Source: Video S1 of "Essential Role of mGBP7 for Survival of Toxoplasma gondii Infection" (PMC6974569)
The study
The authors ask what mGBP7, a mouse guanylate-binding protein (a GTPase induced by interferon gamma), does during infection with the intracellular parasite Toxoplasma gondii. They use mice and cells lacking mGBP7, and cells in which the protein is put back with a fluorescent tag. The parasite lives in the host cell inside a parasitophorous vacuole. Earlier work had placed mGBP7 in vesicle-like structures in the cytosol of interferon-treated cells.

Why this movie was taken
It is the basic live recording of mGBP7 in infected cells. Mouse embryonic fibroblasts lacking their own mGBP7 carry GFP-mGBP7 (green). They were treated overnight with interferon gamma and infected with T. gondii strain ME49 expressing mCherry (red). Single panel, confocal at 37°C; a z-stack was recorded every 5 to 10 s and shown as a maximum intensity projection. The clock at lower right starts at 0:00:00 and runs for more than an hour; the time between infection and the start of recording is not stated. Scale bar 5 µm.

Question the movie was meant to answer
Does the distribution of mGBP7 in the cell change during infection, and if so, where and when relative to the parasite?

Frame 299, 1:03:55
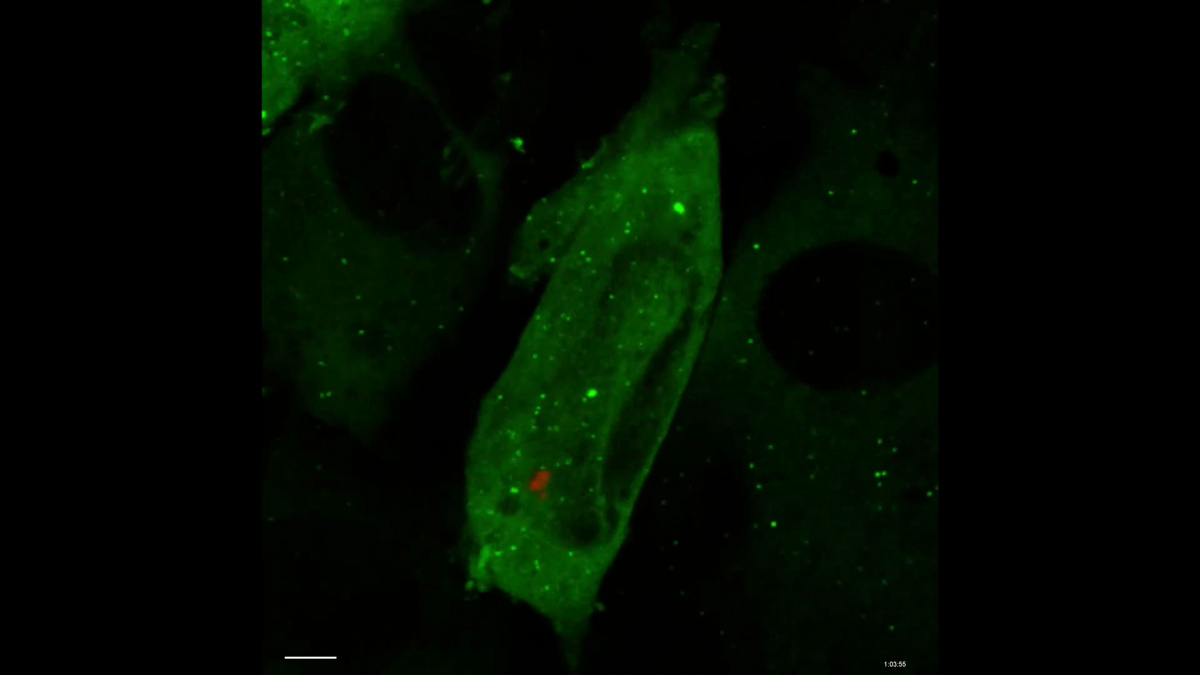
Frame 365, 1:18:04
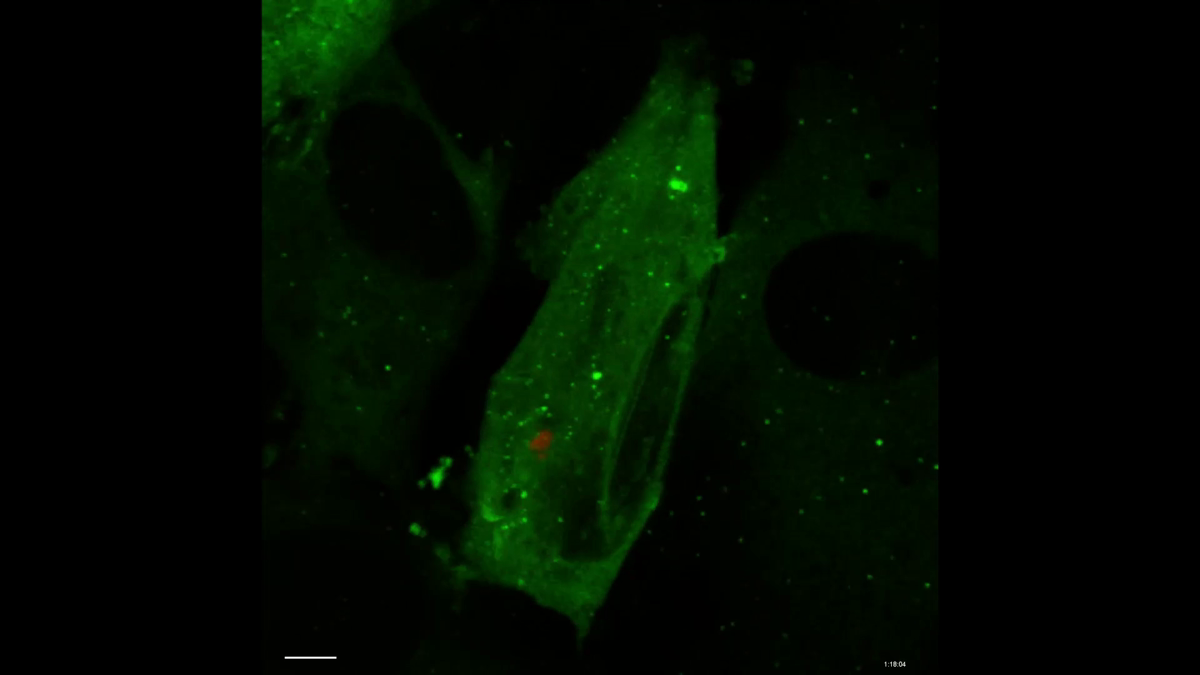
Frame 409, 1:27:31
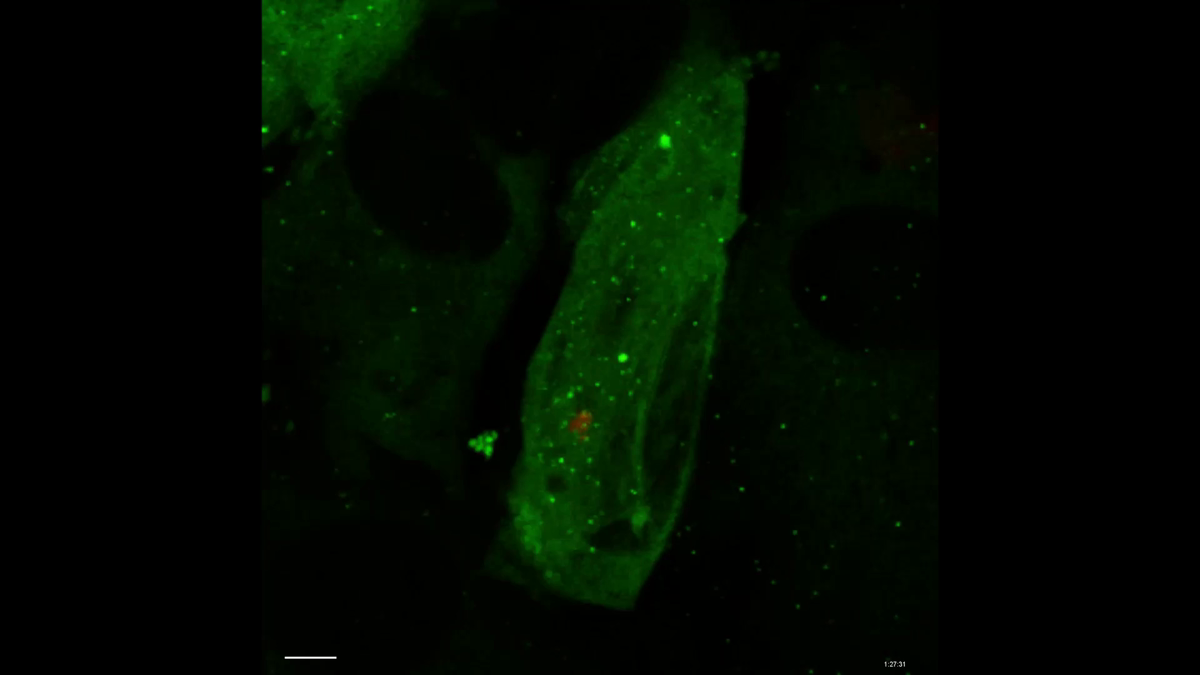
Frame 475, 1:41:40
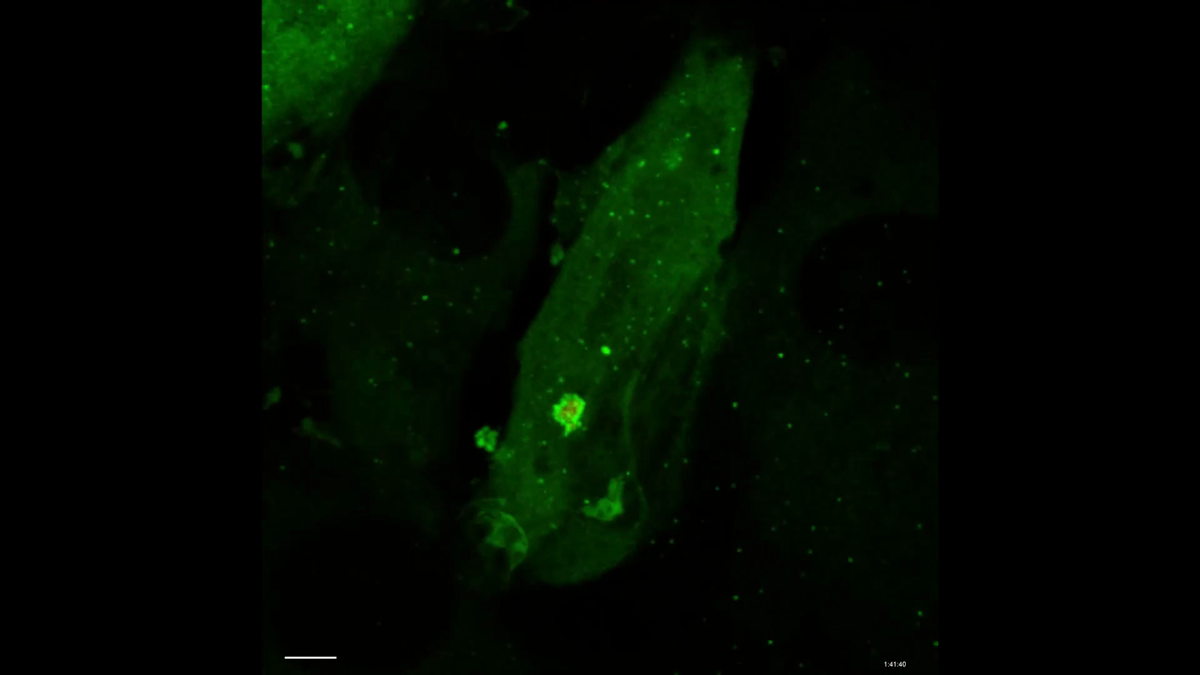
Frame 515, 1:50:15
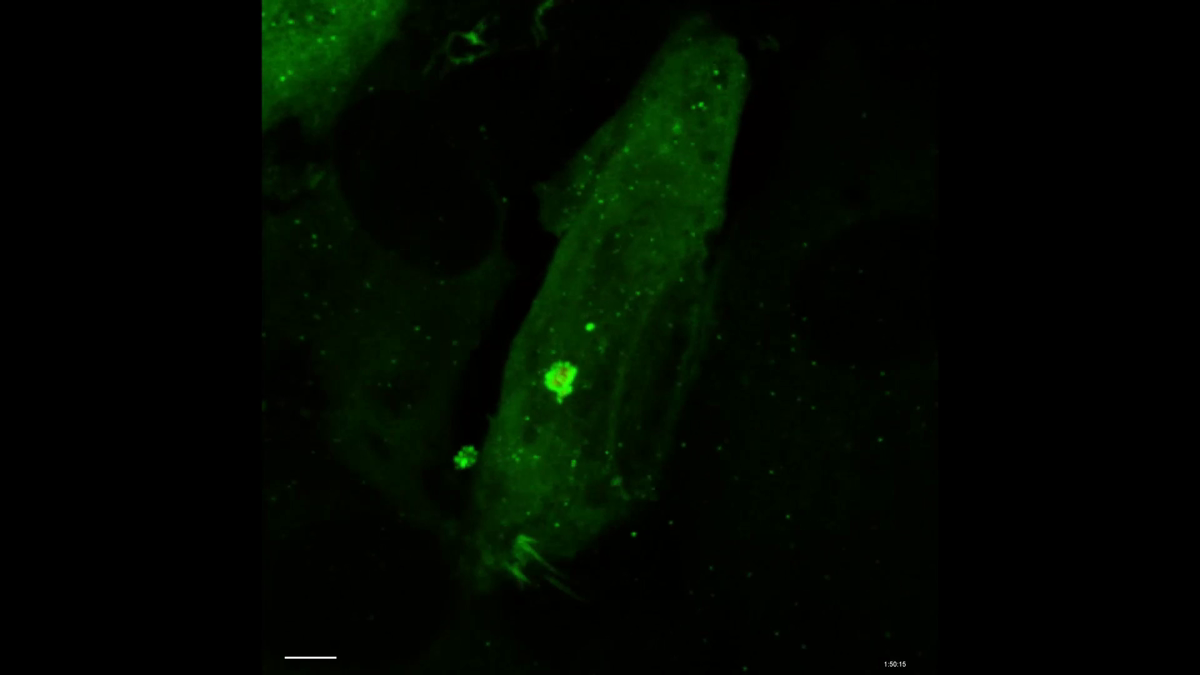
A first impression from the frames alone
Late GFP gain falls over the parasite body while the shell hardly widens. Frames: after the ring closes, GFP increasingly overlaps a mottled mCherry body, while outer width stays near 3.4 µm and mCherry neither spills nor drops abruptly. Inference: mGBP7 may pass a damaged vacuole membrane and reach the parasite surface or interior; alternatively, coat above and below is flattened into the projection. If it is entry, it precedes any gross parasite lysis.

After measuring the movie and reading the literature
Late immune-protein signal fills over the parasite
At the one Toxoplasma vacuole followed in this movie, the host defence protein's signal also brightens over the parasite's middle without the coat getting wider, but a flattened movie cannot show whether it went inside, and the paper already reports entry at later times.

The one test that would decide, a z-slice through the parasite, cannot be run on a projection. What follows concerns one vacuole.

mGBP7 first reaches this vacuole as separate dots at about 1:27 (frame 409), then forms a scalloped ring, then a bright coat whose middle also lights up. The first reader's observation holds. Central GFP rises from about 50 to 194 grey levels while the cytosol dims, and the outline stays 3.14-3.28 µm across. Relative to the rim, the darkest part of the middle rises from 0.30 at frame 441 to 0.57 at 485, then levels off. The relative filling is thus about ten minutes long, not a steady gain to 1:50.

The mCherry neither steps down nor spreads. It fades at roughly the rate of earlier bleaching, although one leak correction gives a 40% fall, so gradual loss stays possible.

The added timing test favours a coat: inner and outer signals rise almost together, the middle lagging by two minutes at most. Simulated hollow, granular shells reproduce the observed ratios; so do half-filled vacuoles; a uniformly full one does not. Against the coat, the S3 vacuole keeps a dark centre for over an hour in the same kind of projection, though its mean inner signal rises too. In S2, mGBP2, which the authors say crossed the membrane, ends at the same darkest-pixel value (0.53) as mGBP7 here. I put a flattened coat at 57%, lumen or surface entry at 30%, parasite cytosol at 10% and artefact at 3%.

Other movies: interior mGBP7 in 1 of 2 further live vacuoles (S2, by eye), and in 1 of 2 fixed volumes selected by the authors (S5, not S4).

The biology is in the source paper. Fig 4A shows this sequence, Fig 5 reports mGBP7 inside about 60% of parasites in real volumes, and the Discussion says live imaging confirmed accumulation within the parasite at late times. Related work showed mGBP2 crossing with axial views and sudden entry of soluble proteins about 20 minutes after vacuole rupture. All that is left is a time course at one vacuole; read as entry it would start 7-16 minutes after arrival, but the movie alone is weak support for that.

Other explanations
1. mGBP7 crosses the vacuole membrane into lumen or onto the parasite surface: about 30%. For: half-filled simulation fits; S2 mGBP2 reaches the same darkest-decile value; S2 mGBP7 becomes granular over the interior. Against: inner lag at most about 2 min and no second phase; no membrane marker.
2. mGBP7 enters the parasite cytosol within this movie: about 10%. For: Fig 5, S5; the Discussion says live imaging confirmed it. Against: uniform full filling does not fit; no mCherry spread or step. Caveat: gradual mCherry loss is not excluded.
3. Pure artefact (saturation, leak, drift, compression): about 3%. Core unsaturated, cytosol dims, parasite tracked.
A tilt or sinking of the parasite that brings a cap into the stack could add to the coat explanation; not testable.

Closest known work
Nearest: PMC6974569 (source, opened): same protein, same claim of entry, shown in fixed Airyscan volumes. Left as new: only the time course of inner signal for one vacuole, which does not establish entry.
PMC4786432 (passages opened): mGBP2 crosses the vacuole membrane, or the vacuole rounds and breaks, then mGBP2 coats the parasite; live, with XY/XZ/YZ projections. Same sequence in another family member, with the axial views missing here.
PMC2629126 (passages opened): soluble fluorescent proteins suddenly enter the parasite about 20 min after vacuole rupture. Here the gain is gradual and is the coat protein itself.
PMC11761162 (passages opened): mGBP2 and galectin-9 in vacuole space and parasite cytosol at 5-6 h; other proteins, fixed times.

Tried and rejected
Fixed circular bands gave core/rim above 1 because the outer band straddled the shell edge; replaced by distance-from-edge bands. Apparent mCherry area growth 2.85 to 3.5 µm² vanishes after leak correction. The 40% corrected mCherry fall was not taken as leakage, because small puncta overstate the leak in large objects, but it remains against a firm 'no loss'. First shell model returned no value for some thin coats; redone with the real measure and granular coats. S2 mGBP7 ratio before frame 110 is unreliable (mask failed on the faint ring). Mean inner ratio does not separate S3 from S1: S3 rises from 0.18 to 0.57-0.77 while its darkest decile stays near zero, and up to 11% of its rim is saturated.

